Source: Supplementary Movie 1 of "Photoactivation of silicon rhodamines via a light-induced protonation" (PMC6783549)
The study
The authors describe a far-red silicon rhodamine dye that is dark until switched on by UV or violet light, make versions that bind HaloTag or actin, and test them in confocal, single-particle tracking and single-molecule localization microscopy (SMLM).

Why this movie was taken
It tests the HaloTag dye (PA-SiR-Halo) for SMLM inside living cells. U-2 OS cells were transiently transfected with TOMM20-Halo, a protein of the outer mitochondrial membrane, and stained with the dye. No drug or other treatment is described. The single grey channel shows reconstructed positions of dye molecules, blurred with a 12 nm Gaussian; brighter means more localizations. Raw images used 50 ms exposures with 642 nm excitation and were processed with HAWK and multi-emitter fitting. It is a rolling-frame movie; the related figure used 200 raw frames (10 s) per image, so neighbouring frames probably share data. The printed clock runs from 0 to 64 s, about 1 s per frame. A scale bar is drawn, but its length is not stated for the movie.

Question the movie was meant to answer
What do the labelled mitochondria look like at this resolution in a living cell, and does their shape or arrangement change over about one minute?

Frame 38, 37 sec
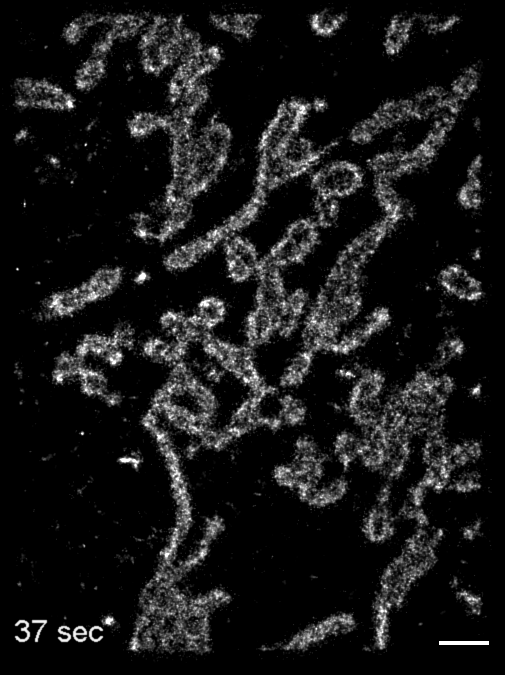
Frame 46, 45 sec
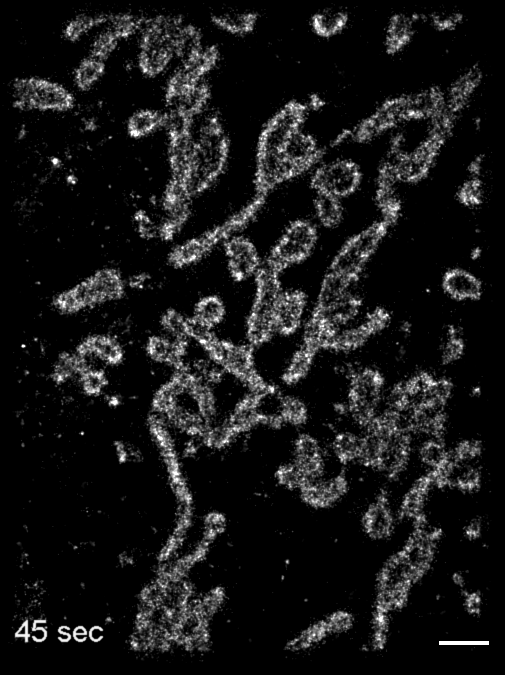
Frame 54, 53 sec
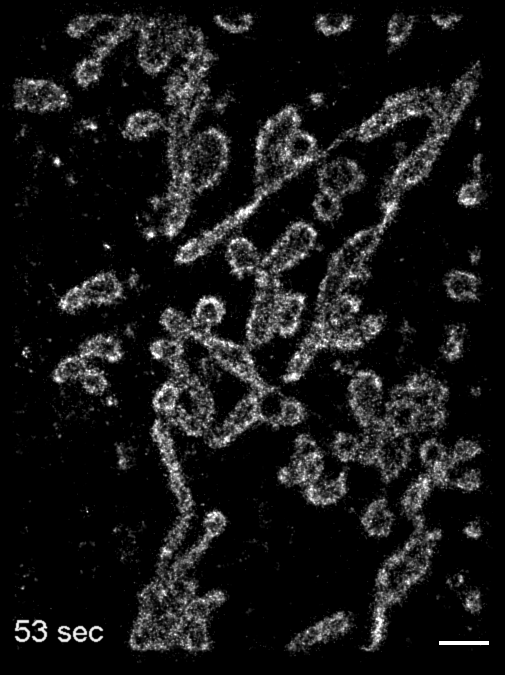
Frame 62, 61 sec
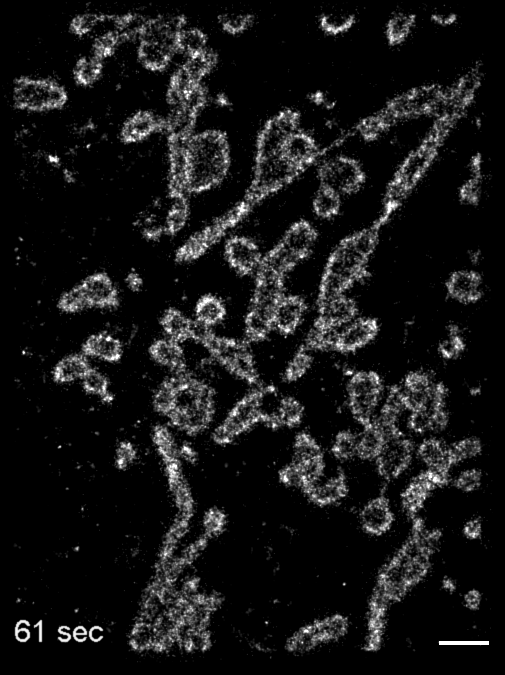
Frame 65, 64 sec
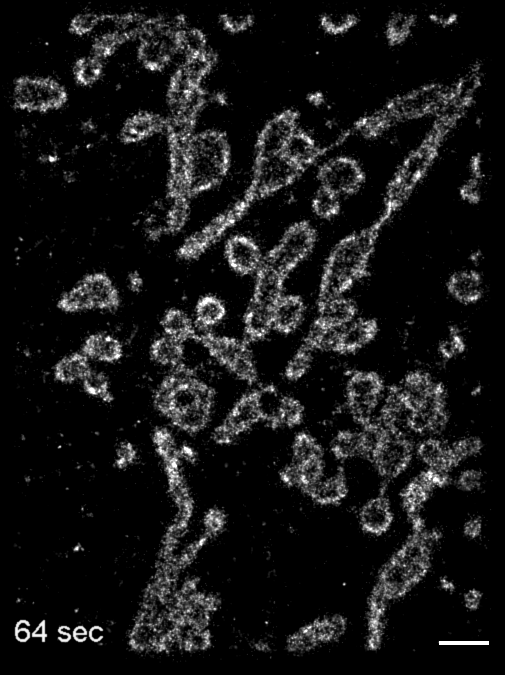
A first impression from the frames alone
One mitochondrion withdraws at its lower end while a thread leaves its other side in the same direction, then its bent shaft straightens into line with the thread. Seen: from about 31-37 s the lower tip backs away from the left rod. From about 33 s the thread advances from the side branch toward the upper rod, in roughly the direction the tip is withdrawing. By 50-53 s the curved shaft, thread and upper rod form one nearly straight line, and the lower tip has not returned. The notes treat tip withdrawal and thread growth as separate events. Inference: a single pull may act through the whole organelle, so a strand much thinner than its parent could carry enough load to reshape and drag it. The left rod's approach lies near the same line, so one microtubule track could serve all these bodies. Motor-driven tubulation is known in other cells, but straightening of the parent by its own thread would be a useful mechanical readout. Alternatives are cytoplasmic flow or independent motors on the shaft.

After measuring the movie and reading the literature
Mitochondrion slides, sprouts a thread, then straightens
In one living cell, one forked mitochondrion let go at its lower end, within a few seconds extended a thin thread from its other side in the same direction, and became straighter over the next 20 seconds, but whether the thread pulled it straight is untested.

What cannot be tested comes first. This is 1 event in 1 mitochondrion of 1 cell; no microtubule image, motor perturbation or thread cut exists, and there is no second movie. Of 2 threads in the movie, only 1 comes with tip withdrawal and lasting straightening.

The movement itself is real. Each frame pools 10 s of data and advances by 1 s, which smears motion. Data entering at one step leave exactly ten steps later, so I could unmix slices of about 1 s and also compare frames that share no data. The lower tip stays still for over 30 s, begins to leave at slices 33-34, drops a bright remnant, and withdraws about 1 um by the end. The branch on the opposite flank surges at slices 35-38; measured against a box just inside the tip, the onset difference is 0 s, range 0 to 2. The thread reaches the upper rod later, around 41-48. The shaft bend goes from 33-41 degrees to about 20 and then 10 in independent frames, and the shaft thins.

The left rod, seemingly stretching, actually translates about 0.8 um in nearly the same direction at slices 32-40. This was not in the first note.

A pull on the organelle is plausible, because kinesin force is known to draw thin tubules from mitochondria. But several measurements count against the specific idea that the thread drags and straightens its parent. The outermost tip starts to go slightly before the branch surge, and the first straightening comes before the thread spans the gap. A control tube's bend, measured the same way, varied over a similar range, from -23 to +4 degrees, though without a trend. Local moves are common: 14 of 15 window pairs contain one, and in the event's own pair 5 of 59 blocks move, in differing directions. The upper arm later draws back roughly the other way, the line is lost after slice 64, and the left rod is separate and lies at a different angle. Independent motors, a sliding microtubule, recoil of a released tip, or coincidence remain open.

The paper reports thin tubules and marks this thread in Fig. 4c, whose crop omits the tip and rod; Supplementary Fig. 16 has no time series. The nearest known work is motor-driven tubulation (PMC7478960). What is left as new is the timed combination in a single event. Co-imaging microtubules and cutting the thread would decide the cause.

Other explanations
(a) Independent motors on several bodies along roughly parallel tracks, or a sliding microtubule carrying them (about 30%). For: the left rod moves in the same seconds; microtubules are reported to transmit their motion to mitochondria (PMC10008531). Against: none decisive. A single straight track is not shown: rod axis 24-30 deg, shaft line 38 deg.
(b) Tip release by detachment or pinching off, then recoil, letting the branch advance (about 20%). For: remnant left behind, abrupt first step, tip change no later than the branch. Against: recoil alone does not explain withdrawal over another 35 s or outward branch growth.
(c) Chance overlap of ordinary movements (about 10%). For: one event; local moves occur in 14 of 15 window pairs; control-tube bend range is similar. Against: shared direction and near-equal onset.
(d) Drift, broad flow, window or reconstruction artefact: drift and broad flow contradicted by block shifts; main changes persist in frames sharing no data. Part of the narrowing could be a height change.

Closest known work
Nearest: PMC7478960 (opened, passages): KIF5B-driven dynamic tubulation, thin tubules rapidly extended and retracted along microtubules, followed with Tom20-GFP. Same: a thin tubule leaves a parent mitochondrion. Left as new: the timed rear-tip withdrawal, neighbour movement and parent straightening, in one event.
PMC10998583 (opened, passages): natural tail-like tubules, including in U2OS, and light-recruited kinesin that draws tubules out; few spontaneous tubules after nocodazole. Differs: parent straightening not described in the passages read.
PMC6013701 (opened, passages): rods shorten in retrograde transport as the rear tip outruns the leading tip. Same: coupled ends. Differs: no thread.
PMC10008531 (opened, passages): mitochondrial curvature fluctuations, transmitted from microtubules. Same: shape as a force readout, and bend changes are ordinary. Differs: no tubulation.
PMC6783549 (source, opened): the thread itself.
The original 2015 tubulation paper and the 2021 membrane-tension paper were searched for, not found in the open set, and not checked.

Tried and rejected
Automatic thread-front and upper-arm-end detectors jumped to neighbouring structures; timing rests on fixed boxes and kymographs, and the arm end is used only as a late trend. Left-rod front values above about 127 px after slice 48 are merges with the tip remnant. Drift, duplicates and saturation rejected. A lower bend at slices 16-24, during the earlier thread, reversed and is within earlier scatter. My first draft said neighbours barely move and leaned on the bend change; a check weakened both (5 of 59 blocks move in that window pair; control-tube bend range is similar, though its lower end is noisy). The order of tip and branch could not be resolved below about 1-3 s.

